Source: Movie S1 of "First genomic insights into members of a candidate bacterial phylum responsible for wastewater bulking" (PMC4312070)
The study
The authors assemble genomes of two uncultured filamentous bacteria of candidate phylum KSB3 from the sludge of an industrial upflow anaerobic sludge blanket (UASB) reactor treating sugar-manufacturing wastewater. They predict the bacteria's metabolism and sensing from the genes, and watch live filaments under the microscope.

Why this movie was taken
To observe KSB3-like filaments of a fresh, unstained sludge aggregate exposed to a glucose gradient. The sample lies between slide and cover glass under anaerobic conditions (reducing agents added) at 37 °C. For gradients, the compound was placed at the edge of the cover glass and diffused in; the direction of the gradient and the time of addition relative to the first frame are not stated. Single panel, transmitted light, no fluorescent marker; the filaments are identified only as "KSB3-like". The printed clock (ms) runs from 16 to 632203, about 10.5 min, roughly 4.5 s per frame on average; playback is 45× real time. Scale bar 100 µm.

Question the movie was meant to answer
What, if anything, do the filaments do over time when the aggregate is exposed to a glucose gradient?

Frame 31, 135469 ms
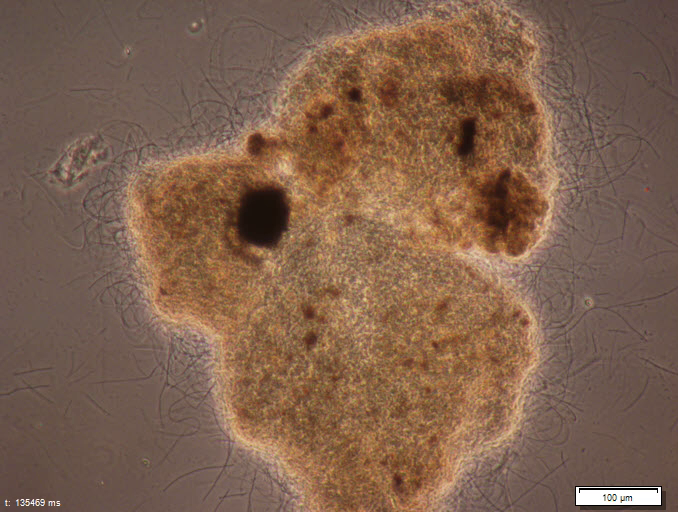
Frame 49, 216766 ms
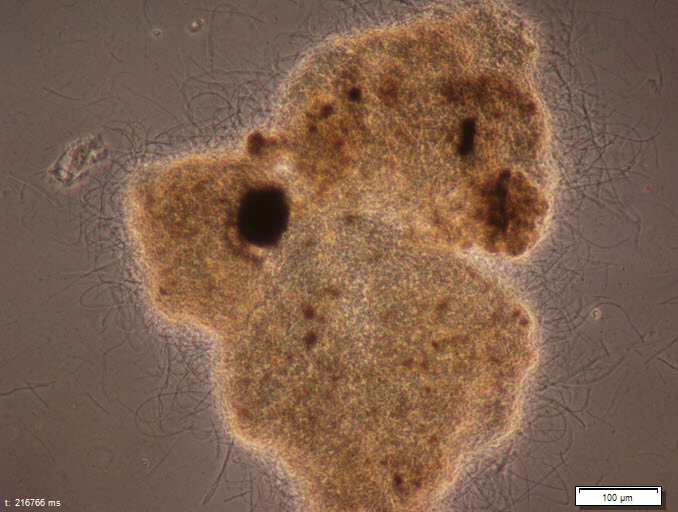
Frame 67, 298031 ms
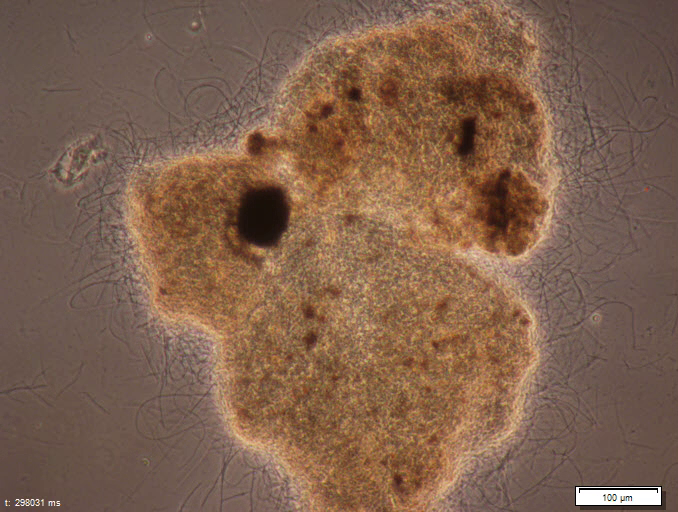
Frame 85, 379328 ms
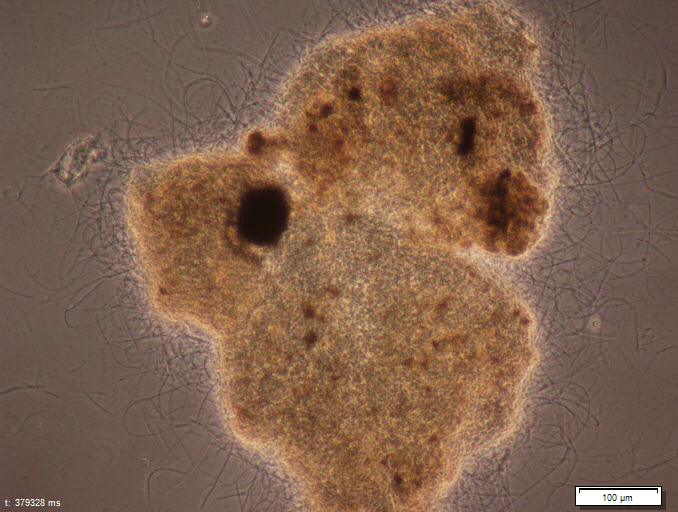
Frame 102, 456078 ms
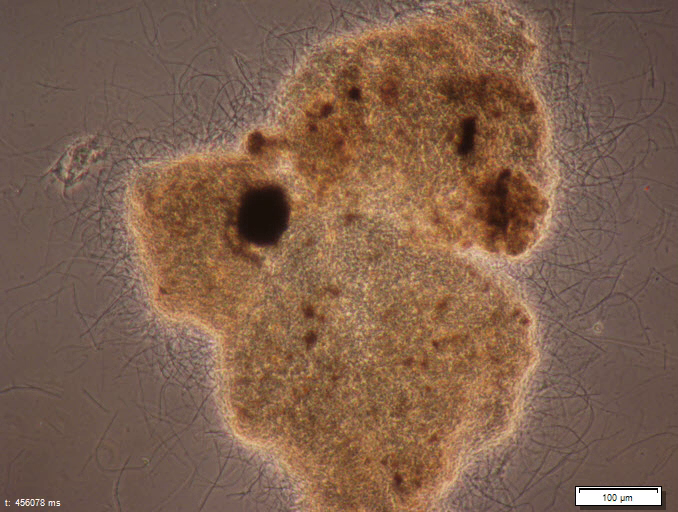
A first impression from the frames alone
Delayed, sustained emergence of filaments after a flat start. The filaments already moved at the start, but the fringe's coverage stayed nearly constant to about 135 s. It then rose steadily from about 200 s to the end, by about two thirds (estimates from the notes). Growth is too slow to add this much filament in minutes, so recruitment of filaments from inside or beneath the aggregate is the likely cause. A delayed rise in an already motile population is what arrival of a signal might produce. Release from mounting, warming, removal of residual oxygen or falling flow could do the same. Diffusion over millimetres takes from many minutes to hours, so glucose may or may not have reached the aggregate, depending on its distance from the cover-glass edge.

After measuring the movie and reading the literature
Filament fringe thickens after a flat start
In this one film, bacterial filaments around a clump of sewage sludge stay about equally abundant for three minutes and then nearly double over the next seven, most likely by sliding outward from the clump, though nothing in the film shows that sugar caused it or set its timing.

Two things cannot be tested with this material: whether glucose caused the change, because there is one movie and no control, and whether the filaments came from inside or beneath the aggregate, because there is no z-stack.

What is seen is one aggregate whose fringe of long, bending filaments thickens. Exposed filament length is steady at first (+1.0±1.4 %/min to 135 s), climbs at 13.0±0.7 %/min from 200 to 400 s and at 9.2±0.5 %/min afterwards, reaching 1.77 times its start; all 6 of 6 sectors end higher. Other thresholds and a threshold-free measure agree. Line crossings give a smaller gain, 1.31 times, and slow after 400 s, so the size is method-dependent.

The first reader's outline needs narrowing. Early on, only two of six sectors are flat; two already rise and two fall. The upper and middle right level off after 400 s.

Artefacts do not account for the gain. The same measure changes by at most 4% in the aggregate interior and 11% in static debris. A 12% sharpening overlaps the steep phase but reverses, while the filaments stay. Settling into focus remains possible.

Growth is too slow. Among 755 tracked filament ends, 306 move outward and 155 inward; leading ends mostly extend and trailing ends mostly follow, on both sides of the aggregate, so a one-way current cannot be the reason. One loop, read by eye, pushes out at about 21 µm/min, shows a free end and leaves, matching the authors' 20-30 µm/min. Outward gliding is the best explanation, at about 80%; the tracker was not checked against hand tracks.

The same tracks count against a switch. Outward bias and the extension of leading ends are already present before 200 s and do not increase later; image decorrelation shows no step either. Two drifting particles suggest that early flow, slowing by about 200 s, may have masked steadier spreading by thinning the right fringe, although one particle moved again later. The authors saw no motion before sugar was added, so if they are right, the stimulus preceded this recording. Glucose arriving at about 200 s is unlikely, about 12%.

The paper reports gliding under glucose, and the passages, legend, two figures and two supplements opened give no time course. Gliding cyanobacteria are known to spread from clumps. What remains new is a measured outward spread of filaments from a sludge aggregate within minutes, in one sample whose filaments are only 'KSB3-like'.

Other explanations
1) Relaxing flow shaping the flat start (about 50% for that part; about 10% for the net gain). For: 2 drifting particles; the upper-left one moves right at about 60-70 µm/min in the first minute and stalls at 190-300 s, the right one slows from about 24 to a few µm/min by 216 s; early left gain with right loss fits. Against: the upper-left particle moves again after 300 s; both flanks rise later; ends move outward on both flanks. Speck tracking was too sparse to map flow. 
2) Focus change, or filaments settling into the focal plane (about 10%). For: the 12% sharpness bump overlaps the steep phase. Against: it reverses while the gain stays, and of 2 static filaments one loses contrast and one is roughly unchanged. Settling needs z-stacks. 
3) Growth (under 2%): near doubling in about 7 min is implausible for an anaerobic fermenter (established knowledge). 
4) Undirected spreading after mounting, warming or oxygen removal: not excluded, and favoured over timed glucose arrival because end behaviour is the same throughout. 
5) Compression artefact (under 3%): keyframe steps every 30 frames in frame differences, none in the length curve.

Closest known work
PMC4312070 (opened): the same movie; gliding reported, net emergence over time not reported. Nearest other: PMC4561352 (opened, passages): Oscillatoria-like cyanobacteria glide, clump and disperse within minutes, with a video of a clump's border spreading in a dish; same kind of event without added nutrient, but phototrophic and faster (50-215 µm/min). PMC11178357 (opened, passages): gliding cyanobacterial filaments buckle at obstacles, resembling the loop. PMC11434263 (opened, passages): Chloroflexus aggregans filaments gather by gliding; opposite traffic. PMC12286601 and PMC11578882: abstract openings only. What is left as new: the time course and outward bias of filaments leaving one UASB aggregate. Yamada 2011 was not found in the searches and not read.

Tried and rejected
Wholesale focus or brightness drift; spliced or repeated frames; a step in filament motion at the onset (none found); a change in outward bias at the onset (none found); a front crossing the field (no clear order); mapping flow from specks (inconclusive); a flat start on all flanks (2 of 6 sectors); a sustained rise on all flanks (not in upper and middle right).

